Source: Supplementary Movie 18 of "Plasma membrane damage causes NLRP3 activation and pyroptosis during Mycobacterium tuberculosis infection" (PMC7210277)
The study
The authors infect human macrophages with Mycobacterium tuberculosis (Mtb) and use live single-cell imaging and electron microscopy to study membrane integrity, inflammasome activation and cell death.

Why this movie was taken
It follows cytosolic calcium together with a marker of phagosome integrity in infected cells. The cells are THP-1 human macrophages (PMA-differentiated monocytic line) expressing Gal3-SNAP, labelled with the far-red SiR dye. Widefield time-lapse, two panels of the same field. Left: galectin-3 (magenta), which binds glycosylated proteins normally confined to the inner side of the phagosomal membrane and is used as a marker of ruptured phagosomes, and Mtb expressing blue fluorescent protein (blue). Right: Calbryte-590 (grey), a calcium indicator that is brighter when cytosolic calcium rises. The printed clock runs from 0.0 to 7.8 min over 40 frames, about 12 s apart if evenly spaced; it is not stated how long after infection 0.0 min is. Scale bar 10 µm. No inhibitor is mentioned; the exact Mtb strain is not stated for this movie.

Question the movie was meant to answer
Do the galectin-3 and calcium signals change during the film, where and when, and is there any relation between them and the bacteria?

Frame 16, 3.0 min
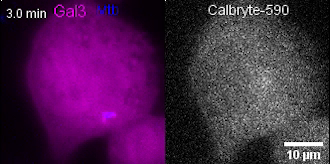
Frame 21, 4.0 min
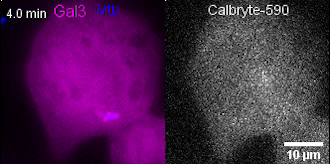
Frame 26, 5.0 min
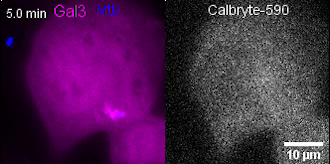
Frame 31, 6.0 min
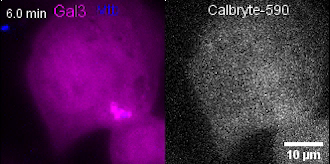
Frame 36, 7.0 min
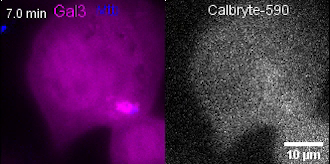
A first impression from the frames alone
Sustained galectin-3 accumulation on Mtb without a cell-wide calcium rise. Seen: galectin-3 gathers at the bacillus from about 2.4 min, grows into a large lobed mass and persists. Calbryte-590 stays near its starting level across the cell for more than five minutes afterwards, while the margin keeps spreading. Established: galectin-3 binds lumenal glycans once a membrane is breached. Inference: this phagosome breach did not let in or release enough calcium to flood the cytosol. Phagosome rupture and large calcium entry would then be separable events, with the second perhaps needing plasma-membrane damage. One cell and a noisy dye limit the claim.

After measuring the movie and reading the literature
Phagosome rupture without a cell-wide calcium rise
As the compartment around a tuberculosis bacterium breaks open in one filmed human macrophage, calcium across the cell does not rise, which the source paper already states and plots for ten such events.

What cannot be tested comes first. This movie holds one cell and one galectin-3 event, with no ionomycin, leak dye or mutant, so the cause of the missing calcium rise is inferred.

What is seen: galectin-3 gathers on the cell-associated bacillus and whole-cell Calbryte does not rise with it. The tracked galectin excess is 6-8 units to frame 11, passes baseline + 3 SD at frame 13 (2.4 min), pauses near 18-19, then exceeds 40 from frame 30 (strip), where it is partly clipped. Calbryte drifts down to 0.97 of baseline in frames 13-20 and 0.93 in the last ten. Cytosolic SiR falls too, so bleaching, thinning or focus is likely. The strongest upward residual, +3.5%, comes before onset; none after exceeds +1.8%. Artificial rises of +5% over three frames are found at 22 of 22 positions, but +3% in one frame at only 4 of 22, so tiny or sub-12-second transients remain possible. The same kind of trace finds about a twofold rise in the one ALG-2/Calbryte movie, Movie 17. The 'spreading margin' is half right: one edge advances, another retracts and area falls slightly.

Other movies help indirectly, with ALG-2 as a calcium marker. In 2 of 3 (Movies 15, 16) Gal-3 comes first: by 5.0 against 10.5 min in Movie 16, and by 26.6 against 39.6 min in Movie 15's sampled frames. In Movie 14 the order is reversed, ALG-2 first. That supports separable events, not a fixed sequence.

The best explanation is phagosome rupture with an intact plasma membrane. The source paper says so: calcium influx was not observed when Gal-3 was recruited, citing this movie. It plots ten flat Gal-3 events beside the ALG-2 spike and prints this cell in Supplementary Fig. 6b. Nothing in the main finding is new. The claim covers this cell plus the paper's ten events, not phagosome or lysosome rupture in general; PMC8986845 states that lysosome rupture raises cytosolic calcium.

One small residue: late in the film Calbryte is roughly 12% brighter over the galectin patch and takes its shape. It barely exceeds features elsewhere in the cell, follows galectin amount, and sits under a saturated far-red patch. Bleed-through, compartmental dye or thickness explain it as well as a local leak. A SiR-only control would settle it. The finding is real, already reported, and scores low.

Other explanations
1. Dye unresponsive or poorly loaded in this cell (about 8%). For: dim, noisy, no ionomycin; neighbour not usable as control because the scale bar covers it. Against: signal about 95 over a background of 13; the paper's other 10 Gal-3 events are flat too.
2. Transient shorter than 12 s, or below about 5% (about 10%). For: such rises escape my test, and lumenal calcium could clear in seconds. Against: the Movie 17 rise lasts minutes; the paper's median shows no bump.
3. Rise hidden by bleaching, thinning or focus (about 3%). For: SiR and Calbryte both decline. Against: post-onset residuals never exceed +1.8%.
4. Local calcium rise at the phagosome (about 8%; compatible with a flat whole-cell signal). For: the excess takes the patch's shape and travels with it. Against: it is strongest minutes after onset, follows Gal-3 amount, and barely exceeds features elsewhere; SiR bleed-through, dye in compartments or thickness are equally able to give it. No single-stain control.

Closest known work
PMC7210277 (source; passages and figures opened): same cell, same claim, with 10 plotted events. Nothing is left as new in the main finding; the unreported remainder is the weak local Calbryte excess, cause unknown.
PMC8986845 (passages opened): injured lysosomes expose sphingomyelin about 5 min before Gal3, with a proposed local calcium leak. Same: galectin entry marks a late, severe breach. Differs: no whole-cell calcium trace at Gal3 onset in the passages read; it also says rupturing lysosomes raises cytosolic calcium, which counts somewhat against a general rule.
PMC6282207 (passages opened): BAPTA-AM blocks the CHMP4A response to LLOMe in HeLa cells; no whole-cell calcium imaging in passages read.
PMC3271072 (opened, no match for calcium or galectin): Mtb phagosome rupture in THP-1 by FRET (abstract).
PMC8406326 (abstract only): galectins recognise damaged Mtb phagosomes.

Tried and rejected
Repeated frames, panel misalignment and Calbryte saturation: none found. Galectin clipping from frame 25 limits only the plateau. Fixed-location control: at the frames 31-34 site the Calbryte ratio is 1.21 when the patch is there and 1.06 after; at the frames 36-40 site it ends at 1.18, so the excess travels with the patch, cause unsettled. Neighbour-cell Calbryte trace discarded (scale bar). Automatic percentiles in Movie 15 useless because overlays saturate; Movies 14 and 15 judged by eye from sampled frames. Cannot be run here: ionomycin response, leak dye, faster sampling, ESX-1 mutant, SiR single-stain control.

